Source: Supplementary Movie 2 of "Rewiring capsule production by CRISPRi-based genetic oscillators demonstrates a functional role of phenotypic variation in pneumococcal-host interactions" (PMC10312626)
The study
The authors build a gene circuit in Streptococcus pneumoniae D39V from dCas9 and three extended sgRNAs that repress one another in a ring. They place the capsule (cps) operon under this circuit to test what variation in capsule production does.

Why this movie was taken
It follows live cells of the CAPSUlator strain (VL4315) in a mother machine microfluidic device, with channels 1.7 µm wide, in flowing C+Y medium at 34°C. mScarlet-I (red) sits with the cps operon and is repressed by the same sgRNA, so it reports cps transcription. mNeonGreen (probably green to yellow here) and mTurquoise2 (blue, probably cyan here) report the other two nodes. Several vertical channels are seen side by side. The printed clock, read as h:min, runs from 00:00 to 23:30, about 10 min per frame. Scale bar 10 µm.

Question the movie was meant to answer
How do the three reporters, including the one tied to capsule, behave over time in growing cells, and how do the cells fill the channels?

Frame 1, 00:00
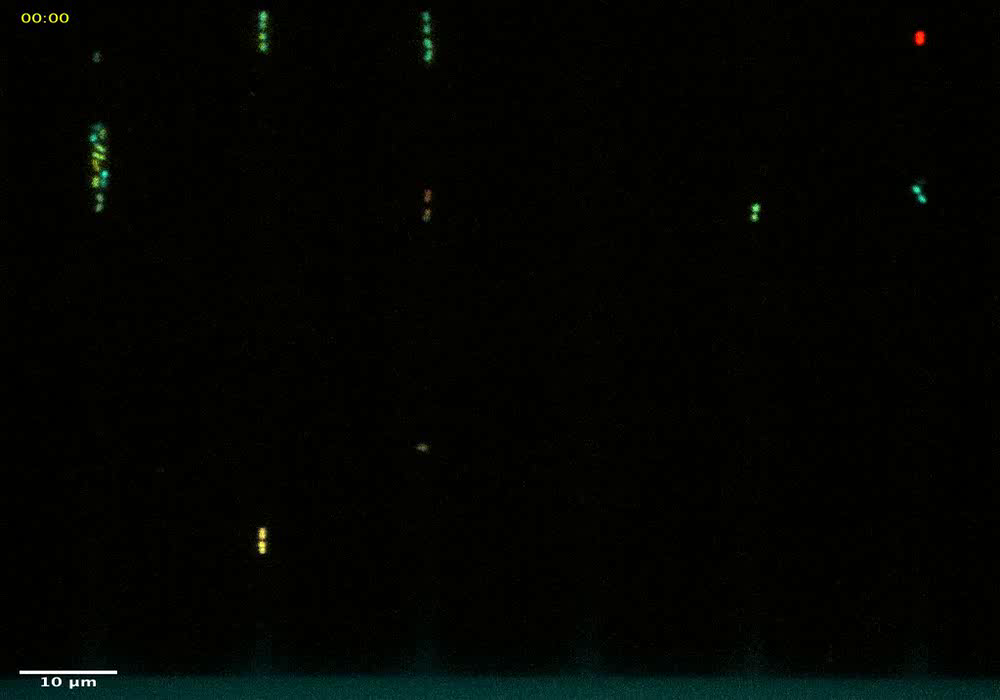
The pneumococci here carry a ring of three sgRNAs, each guiding dCas9 to block transcription of the next, so no node can stay on without eventually releasing its own repressor. In CRISPRi rings generally, this delayed negative feedback can make the nodes take turns, paced by sgRNA decay, dCas9 turnover and dilution as cells grow. mScarlet-I reports the node that shares its repressing sgRNA with the cps operon, so it stands for capsule transcription, not for capsule on the surface; mNeonGreen and mTurquoise2 report the other two. If the reporters are stable, they fade mainly by dilution, and colour will lag behind promoter activity. Medium flows past the open channel ends, where its glow is probably background fluorescence, feeding the cells and carrying off surplus progeny.

At the start the population is sparse and out of phase. Ovoid cells sit as pairs and short chains, as expected when daughters stay joined after division, and one channel has no visible cells. A pair or single cell near one closed end is strongly mScarlet-I positive, so cps is, or recently was, derepressed there. Most others show mainly mNeonGreen and mTurquoise2, and some carry mixtures, perhaps caught between states. Whether these states alternate within lineages cannot be judged yet.

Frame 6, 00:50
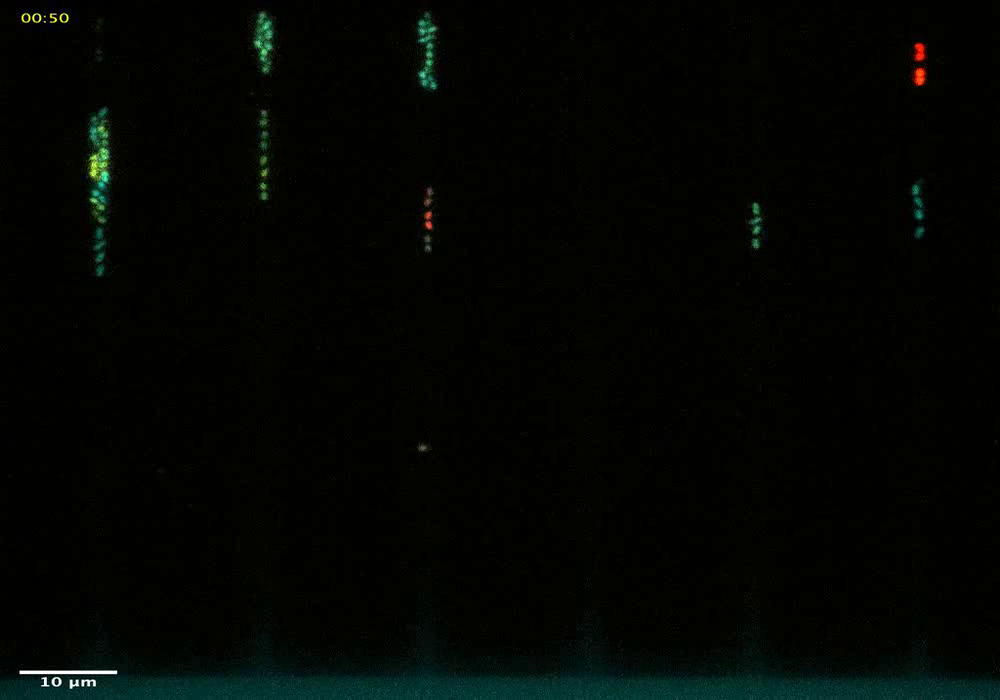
The pneumococci are growing and dividing, roughly doubling in several lineages within 50 minutes. Daughters stay linked, so single cells and pairs become short chains, while crowded groups widen and stagger against the channel walls. One chain, first near an open end, splits around 00:20 and by 00:30 lies about 40 µm deeper. Pneumococcus does not swim, so something passive moved it: loading flow or free drift in the still mostly empty channel.

Reporter states mostly pass from mother to daughters. The mScarlet-I-positive lineage near a closed end stays bright through division; if the reporter is stable, this implies continued synthesis, hence derepressed cps, rather than leftover protein alone. Sisters can diverge, though: in a mid-channel chain, one or two cells become richer in mScarlet-I by 00:50, perhaps the start of cps derepression, while the end cell stays weak. Groups at two other closed ends shift modestly toward mTurquoise2, probably as mNeonGreen dilutes. No lineage has completed a cycle, so this fits node turnover without yet demonstrating oscillation.

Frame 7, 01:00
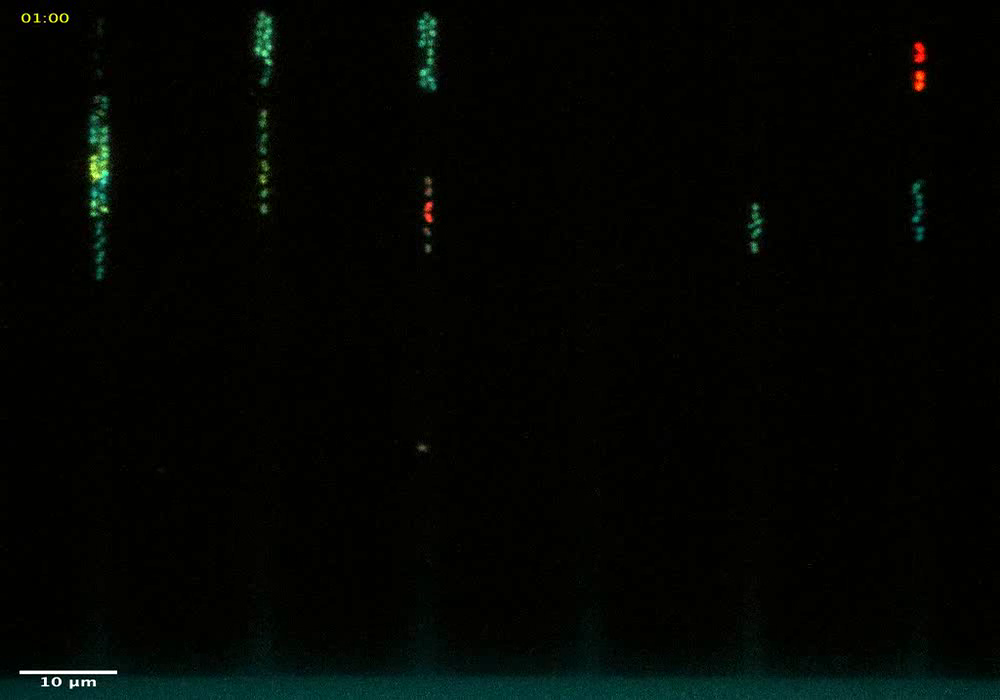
The pneumococci keep growing at much the same pace. In ten minutes the chain and the closed-end group in one channel, and the crowded cluster beside them, each lengthen by roughly a tenth or more, in line with the earlier doubling. The isolated cell nearer an open end stays in place without visible division.

The clearest circuit change is in the mid-channel mixed chain. Its two central cells become more strongly mScarlet-I positive, while the cells on either side stay weak or mixed. Dilution alone would dim a stable reporter, so the rise supports ongoing cps derepression in this pair. mScarlet-I matures over tens of minutes, so the promoter was probably released earlier. Cells sharing a chain and the same medium still differ, perhaps through unequal sgRNA or dCas9 inheritance or random timing of repressor loss.

The closed-end mScarlet-I lineage and the mNeonGreen/mTurquoise2 mosaic in the crowded cluster hold their states, so switching looks slow relative to ten minutes.

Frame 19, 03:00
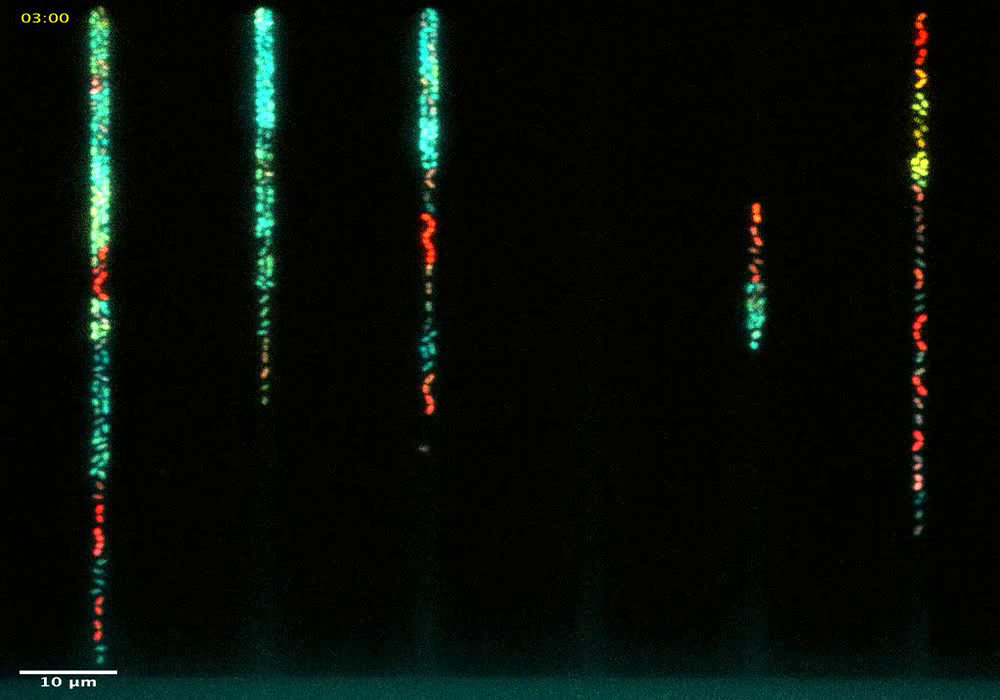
The ring is now turning over within growing lineages. In the mScarlet-I-positive closed-end lineage, cells farther from the closed end pass through a mixed state from about 01:40 and become mNeonGreen-rich from 02:00, while relatives deeper in stay mScarlet-I-bright. Re-repression of cps, followed by dilution of mScarlet-I over roughly two or more doublings, would explain the overlap. The neighbouring chain, initially mTurquoise2-rich, gains mScarlet-I in scattered cells, so cps is being derepressed there, as it is in other channels.

Elsewhere mTurquoise2 brightens despite growth, so the earlier shift was more than mNeonGreen dilution; ongoing synthesis is likely, though crowding adds glow. Together this suggests mScarlet-I, then mNeonGreen, then mTurquoise2, with the last step least certain and no full cycle yet. Alternating short blocks of cells suggest that states are inherited briefly, then drift apart.

One channel is almost filled toward its exit. The isolated "cell" has neither moved nor divided and is probably dormant, dead or debris.

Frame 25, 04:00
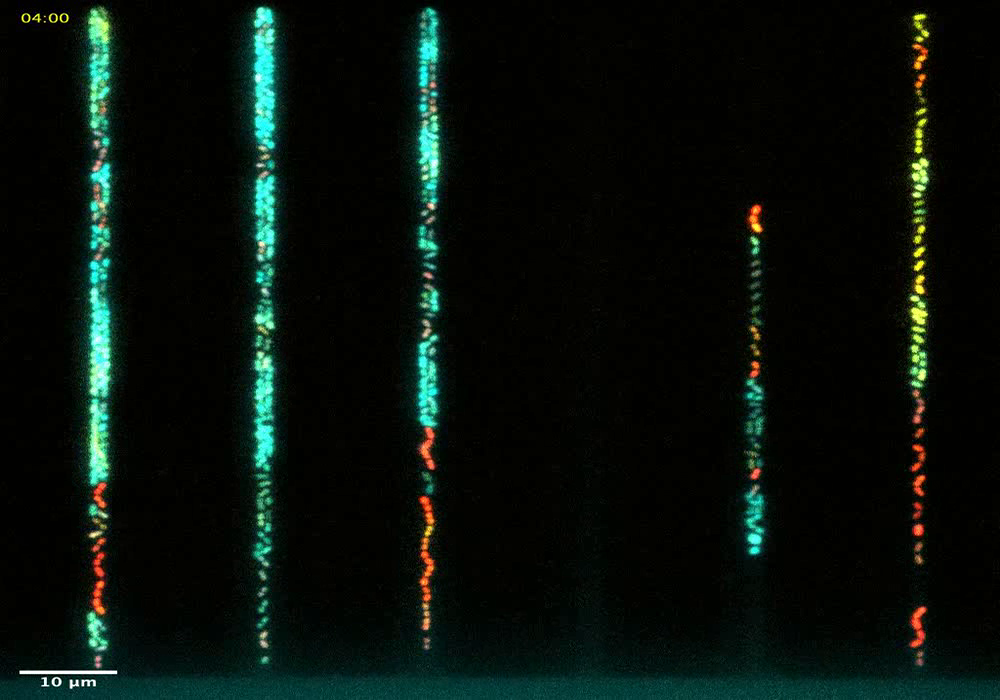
The ring keeps turning, and the order suggested earlier gains support. In the channel that began mScarlet-I-positive, the deepest cells now gain mNeonGreen, leaving only a few mScarlet-I-rich cells there, and mScarlet-I chains in a neighbouring channel also begin to pick up mNeonGreen. The older mNeonGreen-rich block expands as its mScarlet-I fades, as expected from dilution after cps is re-repressed. In the crowded channels, mixed mNeonGreen/mTurquoise2 regions become mTurquoise2-dominated, and scattered cells within them turn weakly mScarlet-I-positive. These may be starting cps derepression, which would close the ring, but no lineage has been followed all the way round.

Growth pushes cells toward the exits, and nearly all the occupied channels are now close to full. Outer mScarlet-I-positive blocks leave two channels between 03:10 and 03:40, so their disappearance is washout, not switching. The shortest chain lengthens abruptly around 03:20, faster than growth allows, probably as packed cells slide into single file. The isolated "cell" keeps its exact place beside the wall while the advancing chain slides past it, so it is probably debris or a mark on the device rather than a pneumococcus.

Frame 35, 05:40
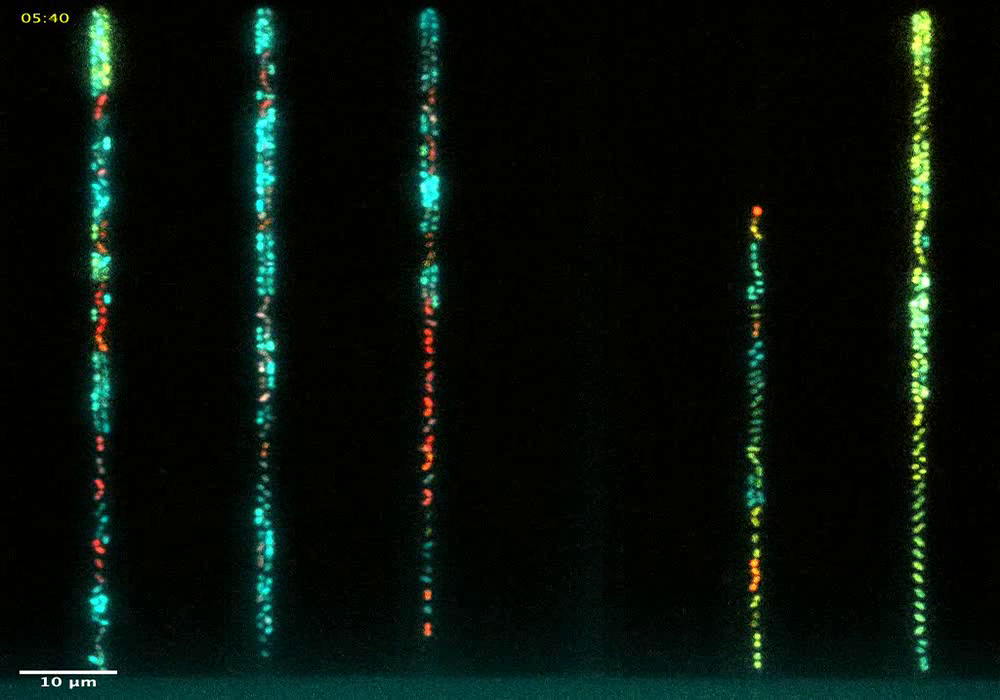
The step that closes the ring, mTurquoise2 to mScarlet-I, now has better support. In the two crowded channels where weakly mScarlet-I-positive cells were scattered among mTurquoise2-rich ones, similar cells become brighter and form short blocks from about 04:20 to 04:50. By 05:40 one channel carries a long, strongly mScarlet-I-positive run. Because growth dilutes stable protein, this rise implies new synthesis, so cps has probably been derepressed there. The channel between them stays mostly mTurquoise2-rich, so lineages switch at different times.

In the channel that began mScarlet-I-positive, mNeonGreen has taken over even the deepest cells, and a mid-channel block is now gaining mTurquoise2. That lineage has thus begun its second step, but none has yet been followed all the way round. In the short chain, mixed cells also shift toward mNeonGreen.

The older mScarlet-I blocks near the exits left by 04:50 as growth pushed cells out. That loss is washout, and residents deeper in carry the cycle forward.

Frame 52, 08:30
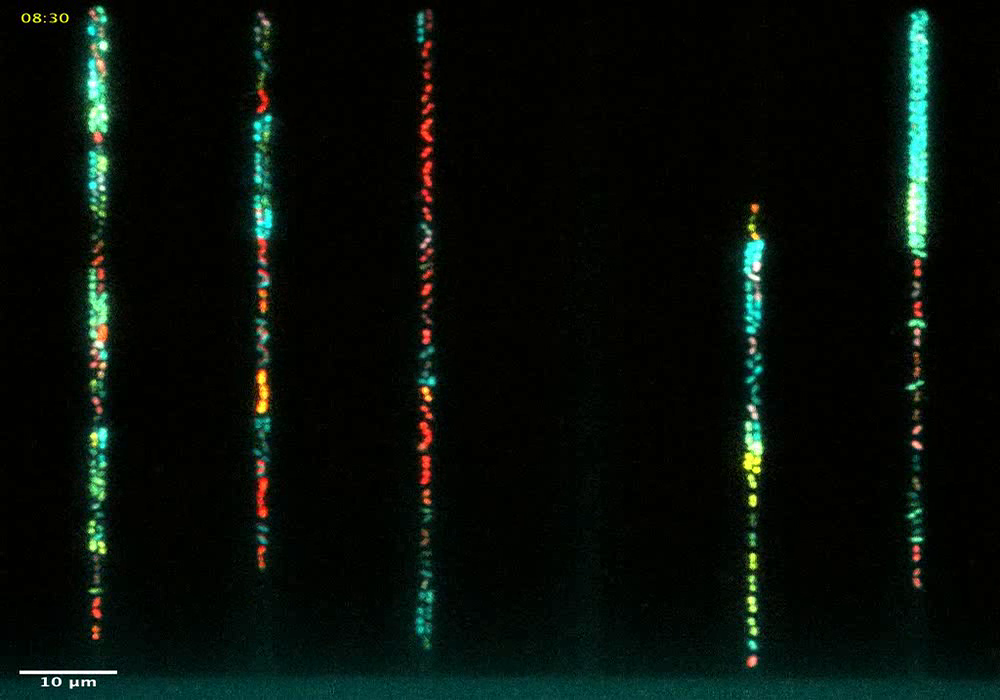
The ring now appears to close within one channel's descendants. In the channel that began mScarlet-I-positive, mTurquoise2 takes over the deepest mNeonGreen-rich cells by about 07:30 and spreads outward as they multiply. Beyond this block, dim mixed cells gain mScarlet-I from about 08:00, implying renewed cps transcription. The order mScarlet-I, mNeonGreen, mTurquoise2, mScarlet-I therefore fits sequential release of the three nodes, although no single lineage is traceable throughout.

In one neighbouring channel, the old mScarlet-I run is flushed out, then fainter cells near the closed end brighten until mScarlet-I fills most of the column, so cps was newly derepressed there. Elsewhere, mScarlet-I blocks begin adding mNeonGreen, and the short chain's inner cells become mTurquoise2-rich. Its innermost few hardly change, perhaps from slow growth.

mScarlet-I-rich cells often lie in single file while mTurquoise2-rich cells pack side by side. Capsule could reduce cell-to-cell adhesion, but outflow and local density could also explain this.

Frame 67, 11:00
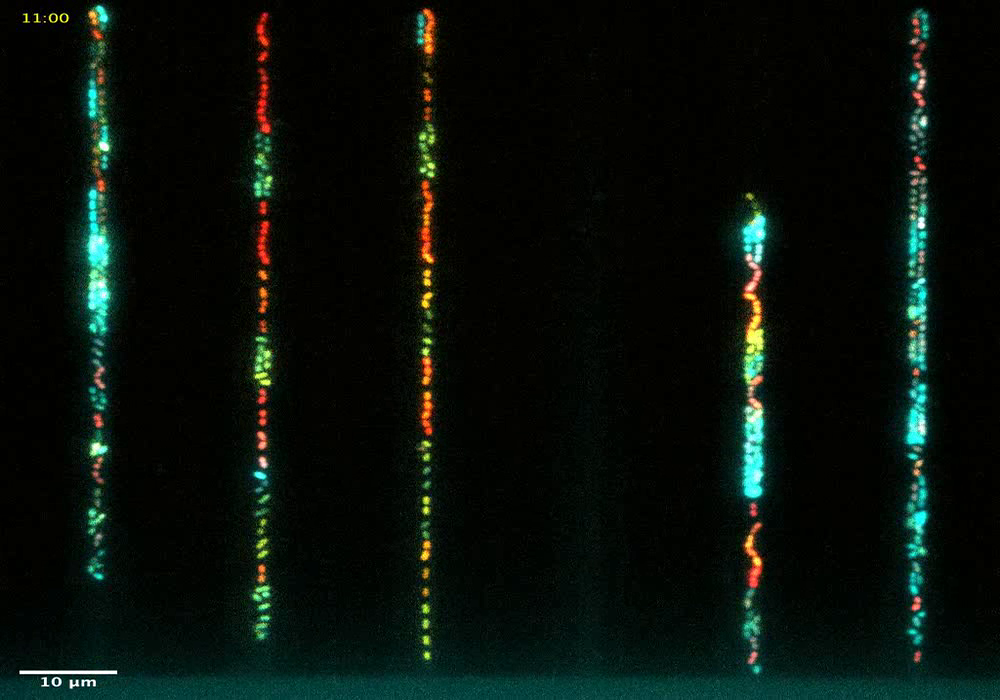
The ring now shows its best-supported full turn. In the channel that began mScarlet-I-positive, the deepest mTurquoise2-rich cells acquire mScarlet-I from about 09:40 and are mostly mixed by 11:00, so cps is probably transcribed again in descendants that have already passed through mNeonGreen. This suggests a cycle spanning many hours and several generations, though the starting phase is unknown and the ancestry is inferred from position.

Other lineages advance in the same order. The column filled with mScarlet-I turns mixed from about 09:20, then partly mNeonGreen-rich, consistent with re-repression of cps and dilution of mScarlet-I. In the short chain, the old mNeonGreen block is pushed out, while new mScarlet-I cells arise deeper in and some gain mNeonGreen by 11:00.

One channel now alternates single-file mScarlet-I runs with wider mNeonGreen-rich clusters. Because these share an outflow path, flow alone explains the packing less well. Reduced adhesion by capsule remains plausible, but mNeonGreen-rich cells in the next channel also lie in single file near its exit.

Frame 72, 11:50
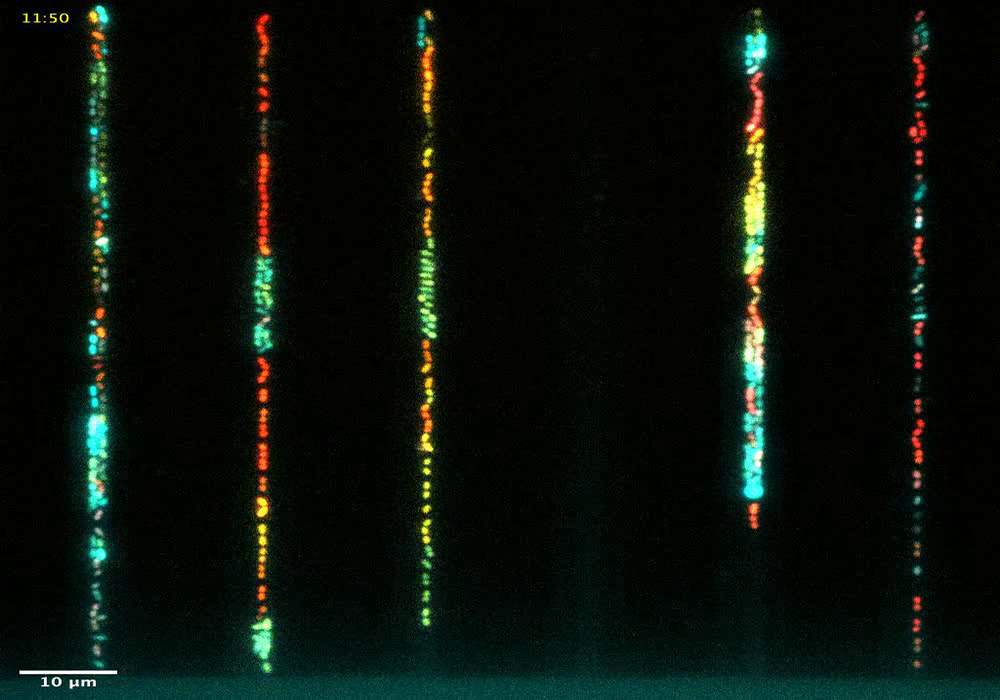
The ring completes its return to cps transcription in the channel that began mScarlet-I-positive. Its deep, mixed cells become clearly mScarlet-I-rich by 11:40 to 11:50. Growth and outflow alone could dilute and flush out mTurquoise2, but not raise mScarlet-I, so cps is probably being actively transcribed. The column also thins from side-by-side rows to single file, consistent with capsule reducing adhesion, though loss of the outer cells could relax crowding too.

The other steps continue: outer mScarlet-I runs in two channels gain mNeonGreen, while one mNeonGreen-rich cluster shifts toward mTurquoise2 as it grows outward, still side by side between single-file mScarlet-I runs. In the next column a clone that never brightened in mScarlet-I also packs sideways, although the single-file runs around it carry mNeonGreen too. Packing there follows cps history better than the current reporter.

The short column shows that mechanics also matter. Its bright mTurquoise2-rich clump stays put, probably jammed. The outer segment is lost by 11:10, and the inner end jumps to the closed end between 11:00 and 11:20, too fast for growth alone: cells growing behind the jam have probably built up pressure and slid inward. Even mScarlet-I-positive cells then crowd behind the clump.

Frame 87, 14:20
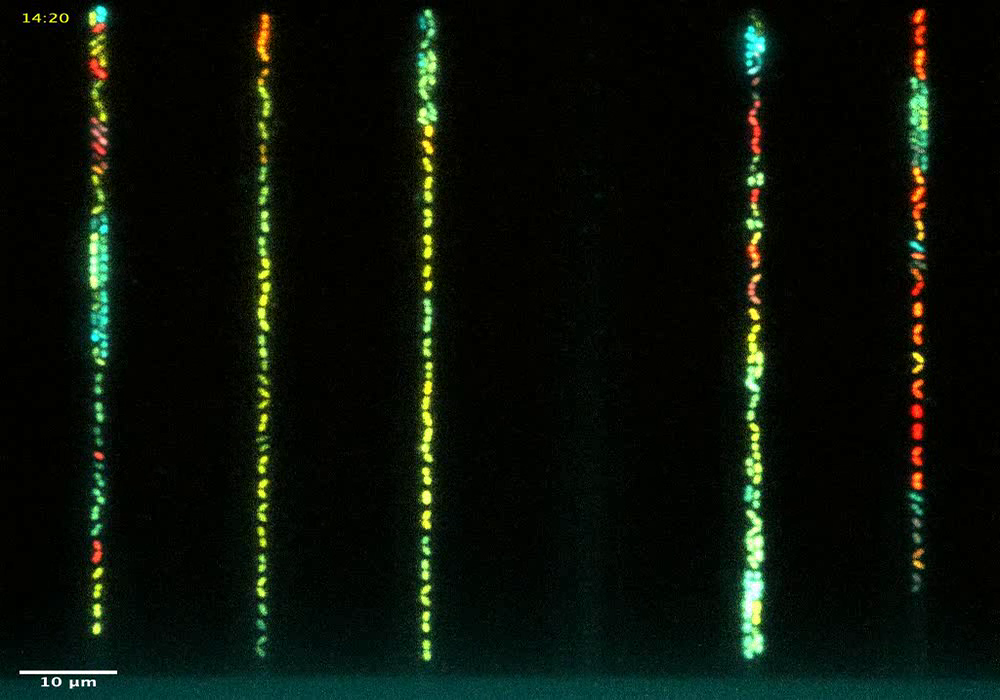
The ring moves most of two columns from cps transcription to the mNeonGreen state, at different paces. In one, mScarlet-I-rich runs turn mixed and then mNeonGreen-rich between about 12:00 and 13:30; its neighbour was already mixed by 11:50 and only completes the step. Re-repression of cps followed by dilution would explain both. The first column's innermost run lags, still mScarlet-I-rich as it gains mNeonGreen, so even close relatives differ. All share the medium, so inherited phase, rather than a common cue, probably sets the timing. The second column's deepest cells already carry more mTurquoise2.

In the channel that began mScarlet-I-positive, cps reporter signal intensifies, while a few deep mTurquoise2/mNeonGreen cells that stay mScarlet-I-poor multiply into a side-by-side cluster between single-file mScarlet-I runs. The newly mNeonGreen-rich columns, however, stay single file. Packing thus fits cps history: capsule made earlier could persist until growth dilutes it, and cells that skipped strong cps transcription would carry little.

The short column's mTurquoise2-rich clump leaves between 12:20 and 13:10, and the crowded cells behind it then spread out, supporting a jam. The small mTurquoise2-rich group at its closed end barely changes, probably growing slowly.

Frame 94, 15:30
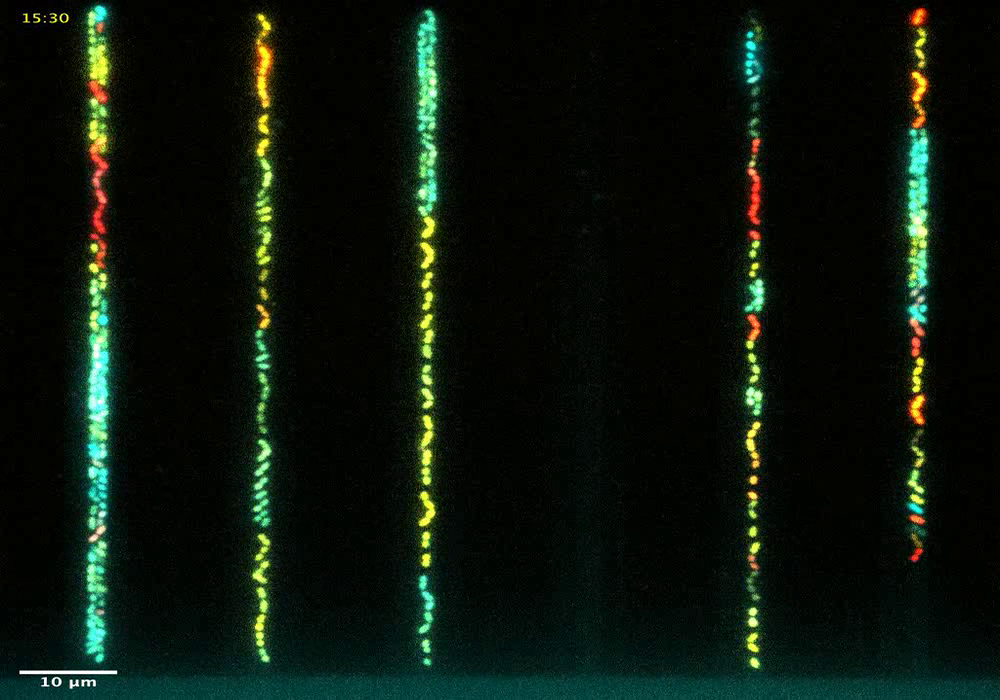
The ring is carrying several lineages out of the mNeonGreen state and into the mTurquoise2 state. The deepest cells of one recently mNeonGreen-rich column shift this way while their cluster lengthens about 1.8-fold in 70 minutes, and a mid-column block next door follows more weakly. Because growth dilutes stable protein, the stronger mTurquoise2 signal in the deep cluster implies new synthesis. In the channel that began mScarlet-I-positive, the inner cluster shifts likewise and roughly doubles. The closed-end cells behind it add mNeonGreen, suggesting that cps is being re-repressed after its second period of transcription, while growth flushes out the outer mScarlet-I runs.

A different column, the one that held the crowded mosaic cluster at the start, now carries the clearest alternating blocks and shows packing set partly by mechanics. Its mTurquoise2-rich cluster expands outward, but its inner edge barely moves until 15:20. mScarlet-I-rich cells brighten and crowd in slanted pairs behind it, then spread into single file by 15:30 as the cluster slides outward, as if a jam had released. Capsule may ease such movement, but packing alone cannot show that.

